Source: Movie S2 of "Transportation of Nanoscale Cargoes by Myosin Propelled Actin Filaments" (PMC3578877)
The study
The authors use the in vitro motility assay, with purified rabbit muscle proteins and no cells. Heavy meromyosin (HMM, a motor fragment of myosin II) is adsorbed to a glass surface, and actin filaments lie on it in a solution containing ATP. They attach cargoes of different sizes and numbers to the filaments and ask how this affects actomyosin function.

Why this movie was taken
It tests the small protein cargo, streptavidin, attached along the filaments. Actin carrying 4 biotins per monomer was immobilised on HMM and incubated with 20 nM TRITC-streptavidin for 1 min; 40 µM free biotin was used to block unoccupied biotin sites on the streptavidin. A companion movie used 1 nM streptavidin. Filaments also carry Alexa-488 phalloidin. Single greyscale panel: most of the movie uses the TRITC filter set (streptavidin); at the end it switches to the FITC filter set (whole filaments), so overall brightness changes there for technical reasons. 5 frames per s, real time; field 85 × 85 µm; scale bar 10 µm.

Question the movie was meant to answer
How do actin filaments labelled with streptavidin at this concentration behave on the HMM surface?

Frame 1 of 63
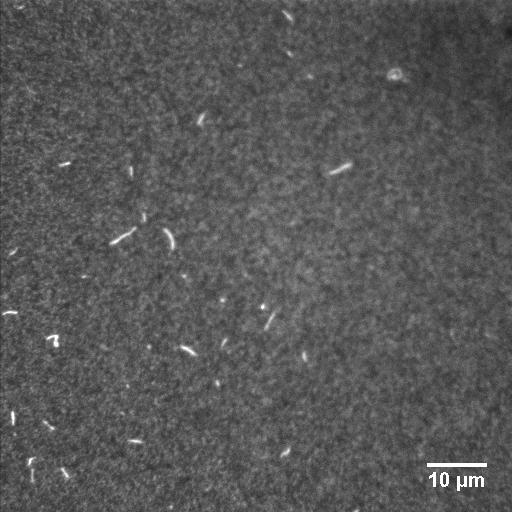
The system is a stripped-down muscle motor: HMM fixed on glass and actin filaments held just above it by the heads. ATP binding releases a head from actin; hydrolysis re-primes it, and it rebinds and strokes as phosphate leaves. With many heads working out of step, a filament normally slides along its own axis, pointed end leading, at several µm per second in comparable assays. The test here is whether streptavidin, a tetramer about 5 nm across, disturbs that cycle when bound along biotinylated actin. It could obstruct myosin binding sites, or tether filaments to the surface or to each other; free biotin fills its spare sites to limit crosslinking.

At this moment the filaments carry streptavidin along their length: the TRITC signal, which reports cargo rather than actin, traces fairly continuous rods, with no clear bare gaps at this resolution. Most are short, about 1–3 µm, with the longest near 5 µm. Several are curved and one is sharply hooked, which fits flexible filaments held at several points, but doesn't distinguish active heads from stuck ones. The small spots are probably very short fragments or streptavidin clusters on the surface. One frame cannot show sliding, so whether these loaded filaments move is still open.

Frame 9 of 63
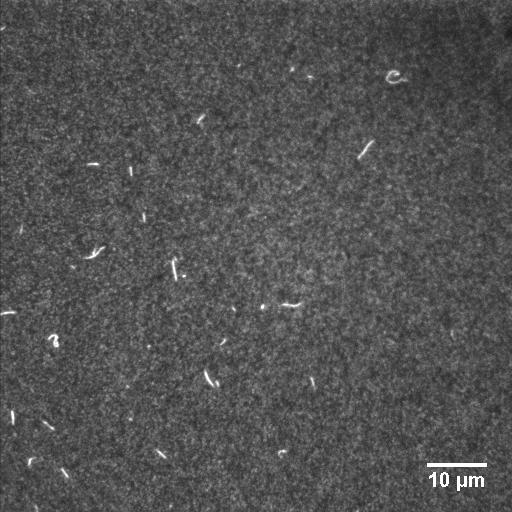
Myosin heads can still drive actin carrying streptavidin: several filaments slide about 4.5–6 µm along their own axes in 1.6 s, roughly 3 µm/s. The sliding is steady, and bodies follow leading ends around turns, as expected when many heads act out of step. The TRITC signal travels with these filaments, so the cargo stays attached and leaves enough myosin sites usable.

A second population stays put, including many short rods and the hooked filament, which only changes shape slightly. Defective, ATP-insensitive heads could hold these, or streptavidin could tether them to the surface; this movie has no cargo-free control to separate the two.

Some filaments probably meet intermittent snags. One long slider's front bends back into a forked outline while its rear advances, suggesting buckling against a held tip. The ring-shaped filament opens into a C with its short tail in place, fitting motor activity on a pinned filament.

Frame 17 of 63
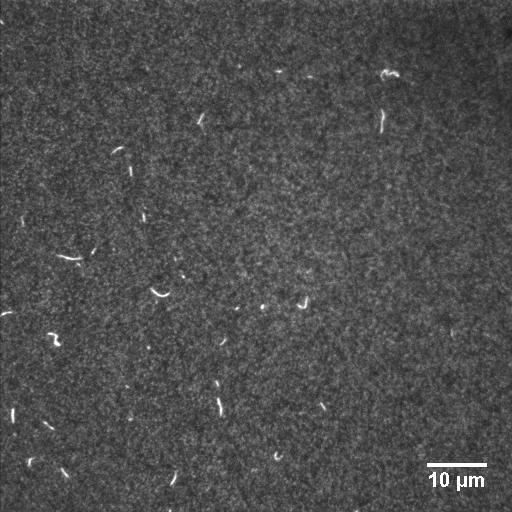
Streptavidin-loaded filaments keep sliding at about 3 µm/s, so enough heads still find actin through the cargo. Filaments about 2 µm long travel nearly as far as those of 4 µm, roughly 4.5–5.5 µm in 1.6 s. This suggests head number isn't limiting for these movers; speed is more probably set by how fast attached heads release.

The earlier fork resolves into a departing filament, now about 4 µm long instead of 5, and a stationary rod of about 1 µm. The rod lies where the leading tip snagged, on a spot that was empty before the filament arrived, so the tip probably broke off as heads behind kept pushing; overlap with a second filament fits poorly. Another slider passes alongside a stationary short rod and leaves it in place, so contact need not produce lasting crosslinks, fitting the free-biotin block.

Paths curve as leading tips find successive heads: one filament turns through a U-shaped bend. Another bends sharply and its body advances only about 2 µm, possibly from brief drag. The C-shaped filament loses its short tail, which moves over 1 µm away, and then kinks, while the hooked one becomes S-shaped without leaving, as expected if heads push filaments that are pinned somewhere. Many short rods remain stuck.

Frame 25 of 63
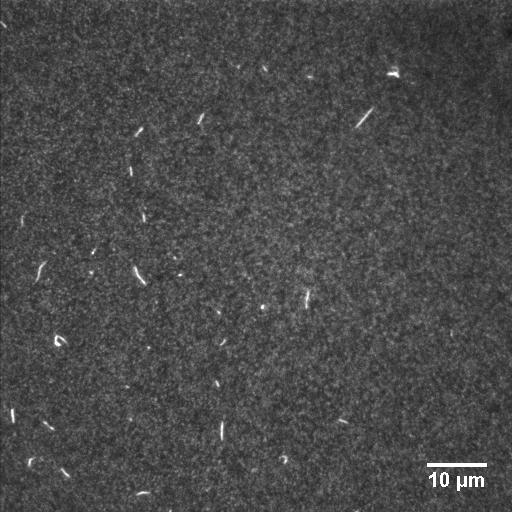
Actomyosin cycling still carries most of the longer streptavidin-loaded filaments at about 2.5–3.5 µm/s. One nearly reverses direction around a tight bend and straightens without slowing noticeably, so the cargo doesn't stop the filament from bending as its leading tip is captured by new heads.

The smallest fragments add a qualification. Several near-spot-sized ones, under about 1 µm, travel only 2–3 µm in 1.6 s, so at least some of the small spots are motile actin rather than surface clusters. Their slower progress fits too few heads in reach to keep one always stroking, so head number may become limiting below the 2 µm filaments noted earlier.

Held filaments still feel motor force. The S-shaped one barely changes for about 1 s; then its roughly 2 µm upper arm slides lengthwise past the bend within about 0.4–0.6 s, disappearing on one side as it emerges on the other, so the outline becomes a loop. Heads are probably driving an arm that has come loose, or already broken, at the bend. The kinked C-shaped filament folds more tightly, while an L-shaped one straightens but advances only about 1 µm, probably pulling against a dragging rear. Many short rods remain fixed.

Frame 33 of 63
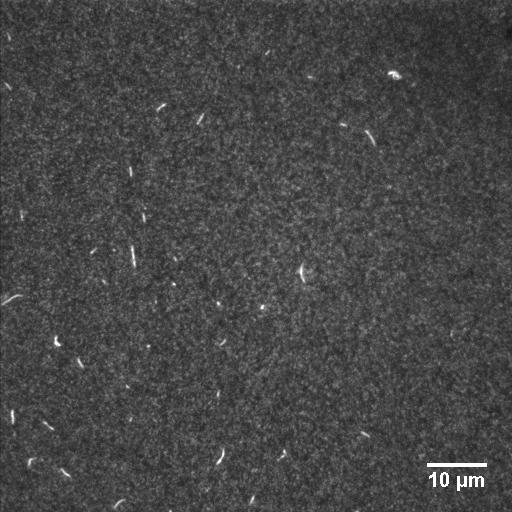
Motor force is breaking filaments as well as moving them. A straight, roughly 4 µm filament kinks within 0.2 s, folds, and takes a forked outline by about 1 s. It then separates into pieces of roughly 1 and 3 µm. The lengths nearly add up, favouring breakage over overlap; the front probably snagged while heads behind kept pushing, until the tight bend pulled actin subunits apart. The same order of slowed tip, kink and break is described in assays without cargo (PMC4995457).

The looped filament also splits: its 2 µm arm comes free and leaves at nearly 3 µm/s, while a bright bent stub stays. The released piece can therefore move normally, so the hold was local. A dead head or a streptavidin tether could provide it.

Holding and moving are not fixed states. One filament of about 3.5 µm slides roughly 3.4 µm in 1 s, then halts for the remaining 0.6 s, so movers can become pinned. A rod of about 1 µm that had stayed put since the start now creeps off by over 1.5 µm. Other filaments continue at about 2.7–3.5 µm/s.

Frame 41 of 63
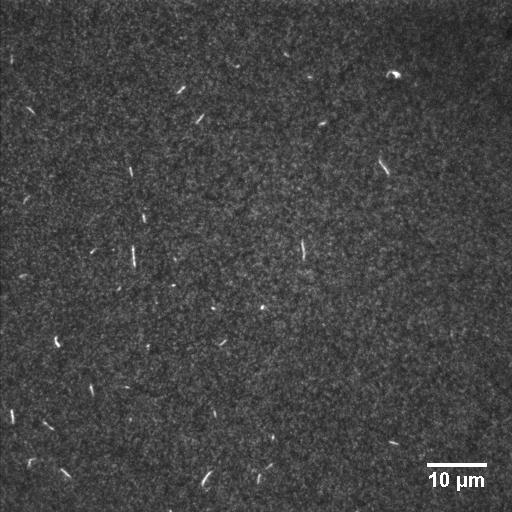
Streptavidin-loaded filaments can regain speed after being held up, so some snags are brief. A 3 µm filament near the field's centre, the one that was L-shaped earlier, starts bent and creeps only about 0.6 µm in 0.6 s; it then straightens and covers about 3 µm in the next second. Working heads probably pulled it past a weak attachment, though this can't tell a dead head from a streptavidin tether. The 1 µm rod that had just begun to creep now slides at about 2 µm/s, another release.

Unhindered 2–3 µm filaments still slide at about 3 µm/s, while rods near 1 µm manage roughly 2 µm/s, supporting the idea that head number limits the shortest ones.

A small forked filament separates into two short pieces that slide away in different directions. It had been a single curved filament writhing in place, so breakage at its bend is more likely than two filaments crossing.

Other holds persist. The looped filament's bent stub hardly changes, while the folded filament left from the early ring opens into an arch without leaving. The straight 3.5 µm filament that slid in and halted now neither moves nor writhes, so it is probably held at several points, or by its rear and pulled taut.

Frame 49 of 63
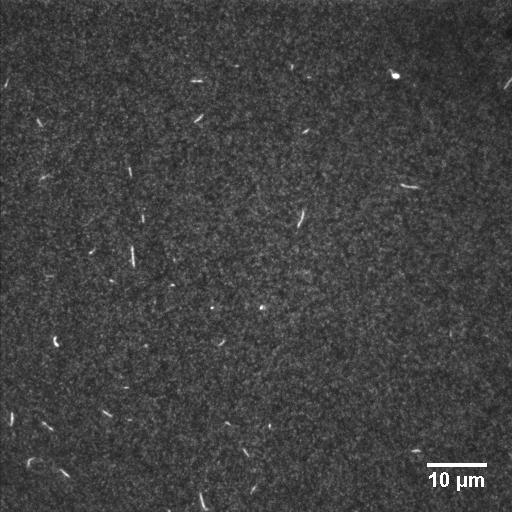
Motor force is now winding a held filament up rather than freeing it. The ring-derived arch's free arm straightens, then shortens over about 1 s until most of it merges into a compact bright body. Heads are probably still driving the arm toward a pinned leading part, where it folds up; breakage or lift-off of the arm from the surface would also shorten it, though neither is seen.

Contacts between loaded filaments can be transient: two short ones meet within about 0.4 s, then part in opposite directions, each covering nearly 5 µm overall. This again argues against frequent streptavidin crosslinks.

The central filament and a 3 µm neighbour still slide at about 3.3 µm/s. However, two filaments near 1.8 µm differ, about 3 against 2 µm/s, so length alone doesn't set the slower speeds; local head density or drag probably contributes. The straight 3.5 µm filament and many short rods stay fixed.

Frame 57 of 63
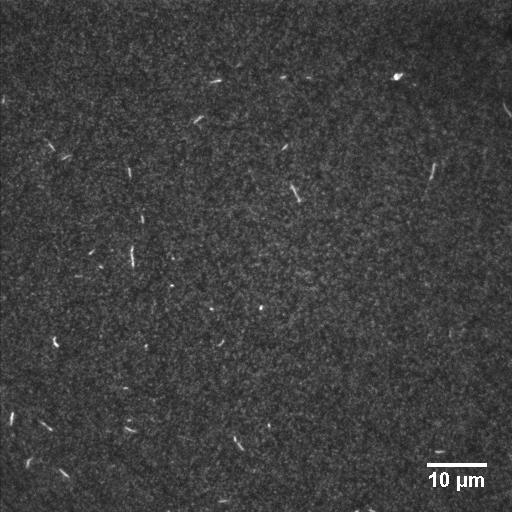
Filament length predicts speed less well than earlier notes suggested. A streptavidin-loaded rod only about 1.2 µm long slides at nearly 2.8 µm/s, close to the central filament at about 2.6 µm/s, while a rod near 1.8 µm manages only about 2 µm/s. Head number may still limit fragments below 1 µm, one of which curves along at roughly 1.5 µm/s, but local head density or drag probably explains much of the remaining spread.

The central filament's 3 µm neighbour turns through nearly a right angle at about 3.4 µm/s, so bending again costs it little.

The compact body stays pinned, but its small projecting end disappears from one side and another emerges on the opposite side. Heads are probably still rearranging the folded filament, though out-of-plane fluctuation could contribute.

Near the lower edge, a small fragment slides up to a short rod and the two now align or overlap; whether they stay joined isn't yet visible. Many short rods remain fixed.

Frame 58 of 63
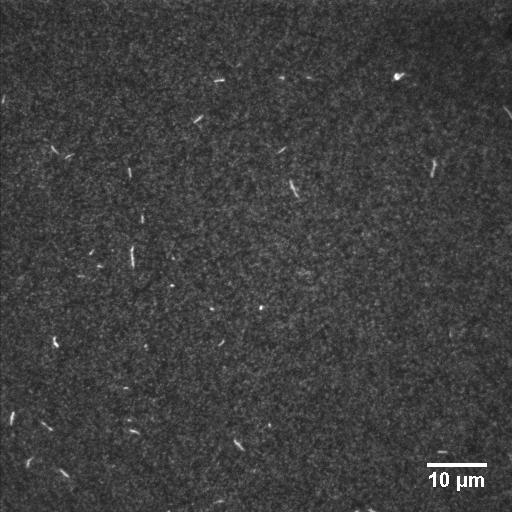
HMM heads keep several streptavidin-loaded filaments sliding without pause over this 0.2 s. The roughly 3 µm filament near the field's centre advances about 0.7 µm along its axis, and the rod of about 1.4 µm next to it about 0.6 µm, both near 3 µm/s. With a known working stroke of about 5–10 nm, that distance represents dozens of successive stroke lengths, so even the short rod probably has heads replacing one another fast enough to keep it moving and on the surface.

Another filament close to 3 µm long covers only about 0.4–0.5 µm while its leading tip deflects slightly. This fits local drag or sparser heads more than length, though so short an interval makes individual speeds uncertain.

Near the lower edge, the small fragment shifts along its partner rod and the two now look like one continuous line; sliding overlap explains this without requiring a crosslink. Many short rods and the compact body remain pinned.

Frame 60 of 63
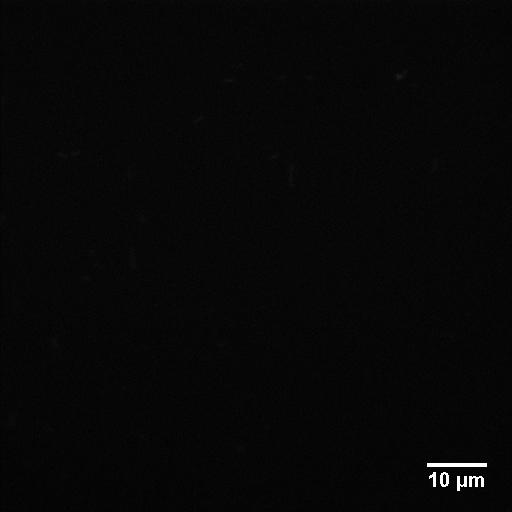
The HMM heads keep driving streptavidin-loaded filaments up to the filter change. The central filament and the rod beside it are each displaced further along their paths, by roughly 2 µm in all. Several movers appear to cover more ground in the second step than in the first, but they probably didn't accelerate together: the switch may have lengthened that interval, so I would not take speeds from it.

One mover does not share that advance. The filament whose tip deflected a moment ago shifts only about 0.5 µm and kinks, so its front has probably snagged. The compact body's new projection lengthens, fitting heads that draw the folded filament out again.

Near the lower edge, a line about 2.7 µm long, probably the fragment and its partner rod, becomes shorter and brighter before the signal drops. Further sliding of the fragment over the rod would do this, supporting overlap, though folding is possible.

The collapse in signal is technical, not cargo loss. Faint traces still mark movers, the compact body and the held straight filament. Some bright streptavidin spots have no visible counterpart, which would fit clusters without actin, but the image is too dim to decide.

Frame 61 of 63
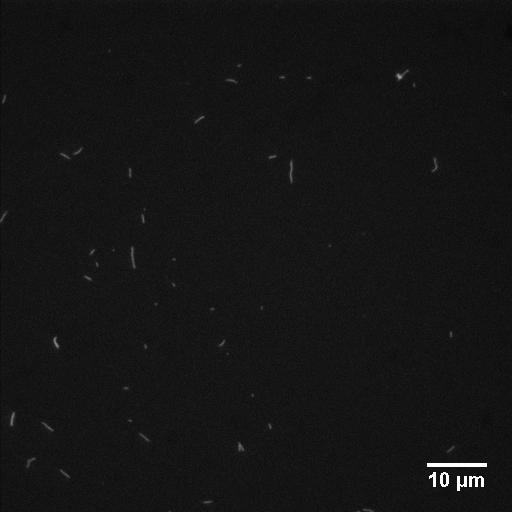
The phalloidin signal now reports the actin itself, and the HMM heads are still moving it: the central filament advances about 0.7 µm along its axis, near 3 µm/s if this step is a true 0.2 s, while the held straight filament stays in place.

That held filament is about 3.6 µm long in actin signal, against 3.5 µm by streptavidin, so cargo appears to cover essentially its whole length. The central filament measures nearer 4 µm than the roughly 3 µm estimated from streptavidin. A short cargo-poor end could explain this, but so could blur from sliding during the exposure. No much longer filaments appear, so the short cargo segments were mostly not patches on long, otherwise bare actin.

Many small spots also carry phalloidin, so they are probably actin fragments under 1 µm, and their absence at frame 60 was largely dimness; this weakens the suggestion there of actin-free streptavidin clusters. The compact body contains actin and keeps its projecting end, which fits a folded, pinned filament.

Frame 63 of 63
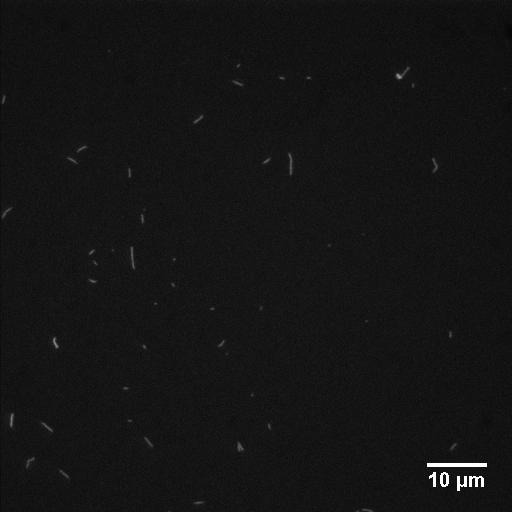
HMM heads keep moving streptavidin-loaded actin to the end of the movie. With phalloidin reporting the filaments themselves, two full steps give speeds matching those from the cargo signal: the central filament advances about 1.3 µm in 0.4 s, and the short rod beside it nearly as far, both about 3 µm/s. The central filament's leading tip bends as the body follows, probably because new heads capture it off-axis.

Two neighbouring filaments, each near 1.7 µm, again move at different speeds, roughly 3.5 against 2 µm/s, so local head density or drag remains a better explanation than length. The bent filament on the far side, which slid at over 3 µm/s until it kinked just before the filter change, only changes its kink angle, so it has been pinned. The compact body's arm grows further, reaching over 2 µm from the body, probably as heads pull out more of the fold. The fragment and rod near the lower edge now form a fork and no longer move, so this contact, unlike earlier ones, has lasted; a crosslink or a shared hold would both fit. The straight held filament and many short rods stay put.

At 20 nM, then, bound streptavidin permits fast sliding, with some snagging and breakage. Without cargo-free filaments here, the stuck fraction can't be attributed to streptavidin rather than dead heads.

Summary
Surface-bound HMM heads bind actin, stroke and let go when ATP binds. Because many heads work out of step, a filament slides along its own axis. Here the filaments carry streptavidin along much of their length, yet from the first seconds many slide at about 3 µm/s and follow their leading tips round tight bends. Many others, mostly short rods, stay in place throughout, but some filaments change state: a slider halts for good at about 6 s, a rod fixed for over 5 s then slides off at about 2 µm/s, and a fast slider is pinned near 11.6 s.

Where a filament is held locally, motor force deforms and breaks it. A slider loses its snagged 1 µm tip by about 3 s, the ring sheds its tail, and at about 4.5–7 s a hooked, a straight and a small curved filament each separate into two. At about 7–8 s the stalled central filament regains speed. By 9.6 s the filament left from the ring has wound into a compact body, which later puts an arm out on the opposite side. From about 12 s phalloidin reports the actin directly, and sliding continues to 12.4 s.

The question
At 20 nM, streptavidin-carrying filaments mostly either slide smoothly at about 2.5–3.5 µm/s or remain stuck, with some stalling, bending and breaking. The cargo travels with the actin, so bound streptavidin still leaves enough sites for productive head binding. Several filaments that meet part again, so lasting crosslinks seem uncommon under the free-biotin block, though one pair stays together from about 11.2 s to the end.

The movie answers how they behave clearly: frames 1–25 show sliding beside fixed rods, frames 9–35 breakage, frame 41 recovery, and frames 61–63 movement in the actin signal. It only partly answers whether streptavidin alters function. In the companion 1 nM movie a faintly labelled filament slides in and curls into a pinned ring, and every filament in its actin segment stays within about 1 µm, so holds don't need the higher load. In cargo-free assays only 47–82% of filaments moved before dead heads were removed (PMC6494787). Slowing and the stuck fraction therefore cannot be assigned to cargo.

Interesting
1. *Local holds break filaments, and released pieces usually slide on.* A single dead head or streptavidin tether could provide the hold. I am fairly sure of the separations, unsure of the cause, since kinking and breakage also occur without cargo (PMC4995457). Test: compare breakage and pinning with and without streptavidin, after removing ATP-insensitive heads.

2. *The compact body puts out an arm that lengthens from frame 56 to over 2 µm by frame 63.* Folding by motors may be reversible, with heads pulling the filament out again. Confidence is fair, because the arm grows before the filter change and again after it. Test: image actin continuously, marking filament polarity.

3. *Cargo load looks similar on most fixed filaments, with a few exceptions.* The streptavidin-to-phalloidin ratio is alike for most of them, and most faint phalloidin spots have weak streptavidin when frames are averaged. One fixed spot has about three times the usual ratio; it could be a heavily loaded fragment or a cluster beside one. Confidence is low, since the labels were not recorded together. Test: record both labels simultaneously and relate their ratio to speed and pinning, including filaments of equal length that slide at different speeds.

